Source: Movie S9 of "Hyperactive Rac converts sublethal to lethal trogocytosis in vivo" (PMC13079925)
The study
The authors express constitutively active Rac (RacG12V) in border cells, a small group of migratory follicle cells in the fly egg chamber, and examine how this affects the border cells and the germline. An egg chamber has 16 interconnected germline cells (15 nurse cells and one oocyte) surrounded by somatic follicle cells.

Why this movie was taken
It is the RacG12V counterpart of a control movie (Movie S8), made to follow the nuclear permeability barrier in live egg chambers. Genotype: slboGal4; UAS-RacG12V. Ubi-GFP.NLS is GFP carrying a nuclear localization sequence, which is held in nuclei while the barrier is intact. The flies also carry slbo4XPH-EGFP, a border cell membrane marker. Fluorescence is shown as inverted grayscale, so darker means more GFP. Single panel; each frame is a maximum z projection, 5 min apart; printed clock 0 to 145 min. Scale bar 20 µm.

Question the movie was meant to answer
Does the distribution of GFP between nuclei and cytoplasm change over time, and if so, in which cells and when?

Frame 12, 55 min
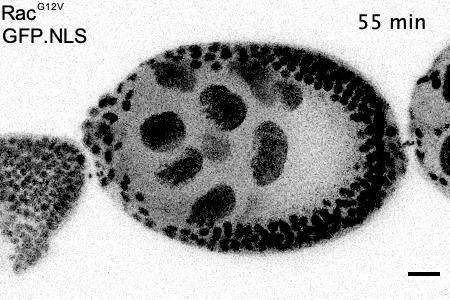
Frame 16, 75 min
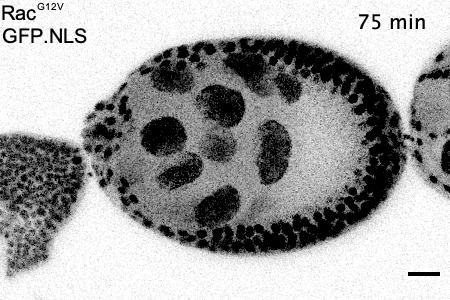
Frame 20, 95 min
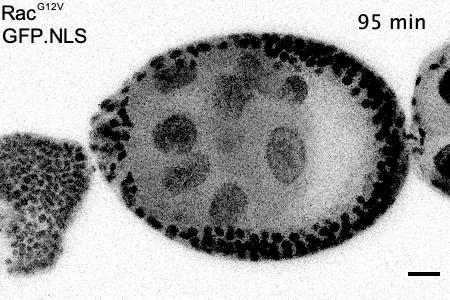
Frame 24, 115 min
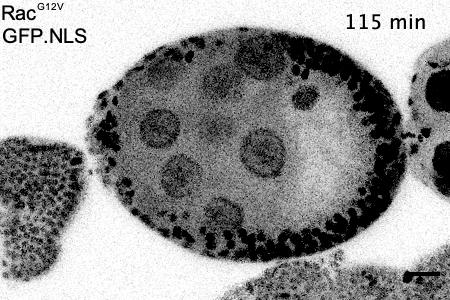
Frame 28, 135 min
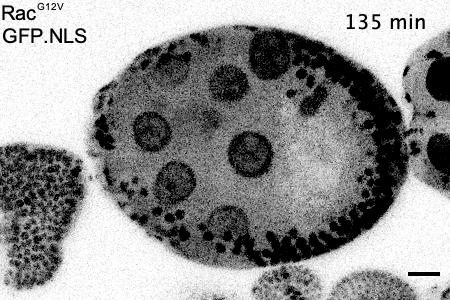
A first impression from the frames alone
Nurse nuclei lose their permeability barrier one after another within about 10-15 min, starting farthest from the Rac-expressing anterior cluster. Frames: the nucleus beside the oocyte pales by 85 min, the central, flank and ventral-looking nuclei by 90-95 min, and the round nucleus nearest the anterior cluster last (dark at 90, pale at 95-105), while the shared cytoplasm darkens. Knowledge: GFP.NLS leaves nuclei when leakage exceeds import. Inference: a direct attack by RacG12V cells should hit the nearest nurse cell first, so the order suggests a signal spreading through ring canals (calcium, energy loss, a protease), a mechanical trigger at the nurse-oocyte border, or differing thresholds to a shared insult.

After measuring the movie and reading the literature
Nurse nuclei leak oocyte-side first, front last
In the one fly egg chamber filmed this way, the support-cell nuclei beside the egg cell leaked first and those at the front, nearest the attacking border cells, roughly ten minutes later, which the movie's own legend already says in outline.

What could not be tested comes first. Only one RacG12V movie carries GFP.NLS, so the order of leakage rests on one chamber; the leak was not filmed with the caspase inhibitor; and in this movie the border-cell marker shares the GFP channel, so extra Rac-expressing cells cannot be seen.

Within that chamber the observation is real. All nine tracked nuclei lose contrast. The oocyte-border nucleus falls from 2.05 to 1.41 times cytoplasm between 80 and 90 min, when the round anterior one is still at 2.10. Front and back differ by 7 to 12 min depending on the measure. Position predicts timing (rank correlation -0.48 to -0.83 with all nine, -0.75 to -0.95 without one uncertain nucleus); starting brightness does not. Display clipping may hide the start of the anterior fall, yet an equally clipped posterior nucleus falls first. Two nuclei fit the order poorly. The control chamber does not leak.

The authors report this. The movie legend says posterior nuclei fail first and that loss spreads, and Fig. 4E' points at the pale posterior nuclei.

As a rule, the order fails. Chromatin condensation, a different event used as a stand-in, shows no clean posterior-to-anterior order in any of four movies. In S13 the farthest nucleus is early and the nearest later, but a mid nucleus is latest under most settings. S11 starts in the middle. S4 is nearly synchronous, with a large posterior nucleus among the last. The paper also describes a start in a cell touching a border cell. What remains is modest: the nurse nucleus nearest the border cells need not go first.

Why posterior first here? A shared commitment to death with differing thresholds is my leading guess, at about 40%. A strong rival came from the supplement: in Fig. S1C a UAS reporter driven by slboGal4 lights up posterior-pole and other follicle cells in a RacG12V chamber, and Fig. 8 draws caspase activation in posterior follicle cells. RacG12V is therefore probably not confined to border cells. Those cells border the oocyte, and I saw no clear marker at the nurse-oocyte boundary, so the link is unproven. A calcium pacemaker is not favoured but not excluded, because BAPTA lowers death.

Some nuclei regain GFP (1.32 to 1.63 beside the oocyte), others do not; chromatin binding or residual import could explain it.

GFP.NLS with a separate-colour Gal4 reporter, at one-minute intervals, with and without Q-VD, in many chambers would settle start site and cause. As it stands this is a confirmed, already published observation.

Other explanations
1. A posterior Rac source, about 25% (raised on rechecking). For: Fig. S1C shows UAS-PH-GFP driven by slboGal4 in posterior-pole and other follicle cells of a RacG12V chamber; Fig. 8 draws green cells and follicle caspase activation at the posterior pole; slbo marker in posterior follicle cells of S11, faint in S13. Against: those cells touch the oocyte, not the first nurse nuclei; no clear signal at the nurse-oocyte border in S4, S11, S13. Unreadable in S9, where the marker shares the GFP channel.
2. Chance start in one cell, then a front through ring canals, about 20%. For: paper's wording of spread; S7 condensation starts in a cell touching a border cell. Speed 6-10 um/min is slower than apoptotic waves in frog extract (about 30), though the canal route is longer. Against: 5-min sampling cannot show a front.
3. Mechanical trigger at the nurse-oocyte border, about 10%. For: F is squeezed, then rounds. Against: height rises smoothly from 40 min with no jump at the leak; B is also squeezed and leaks later; rounding may follow leakage.
4. Other, about 5%, including a calcium pacemaker: paper reports no detectable calcium change (Fig. S1C), and S13 dies in BAPTA; but BAPTA lowers death (79 to 46%), so calcium is not excluded as a contributor.
Separate questions: reduced import or energy loss instead of envelope breakage, about 20% (nuclear outlines stay, some nuclei regain signal; chromatin binding is equally possible); display or focus artefact for the order, under 5%; culture damage, under 10% (control stable, n = 1).

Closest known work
Nearest: PMC13079925 (opened, source): same movie, same order, same spread. Left as new: only finer timing in one chamber and partial regain in some nuclei.
PMC8228772 (opened by keyword, review): starvation death in mid-oogenesis is synchronous with fast lamina breakdown; developmental death has nuclear permeabilisation and asynchronous collapse. Different triggers; no posterior-first order in the passages read.
PMC11237086 (opened by keyword): apoptotic trigger waves in frog egg extract; in vitro and faster.
PMC11639682 (abstract only): ferroptotic waves between human cells, about 5.5 um/min; other mechanism.
PMC11734916, PMC6613820 (abstracts only): nurse cell death programs; no order given.

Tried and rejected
Corrections to my first submission: I had counted S13 as posterior-first and left out its low mid nucleus, which condenses after the anterior one (80-85 versus 65-70) under most settings; I had reported the order only without H, and all 9 nuclei give a weaker -0.48 to -0.83; I had quoted one delay (11 min) where methods give 7 to 12; I had said several nuclei regain signal without naming those that do not; I had underweighted posterior slbo-Gal4 activity.
Rejected: brightness and clipping as the cause of the order. Unusable: whole-chamber area (neighbours enter the mask); texture metric on dim S11 nuclei; S13 far nucleus partly a focus change (mean 29 to 88). Weak: the S13 posterior green spot (peak 8 against 121).

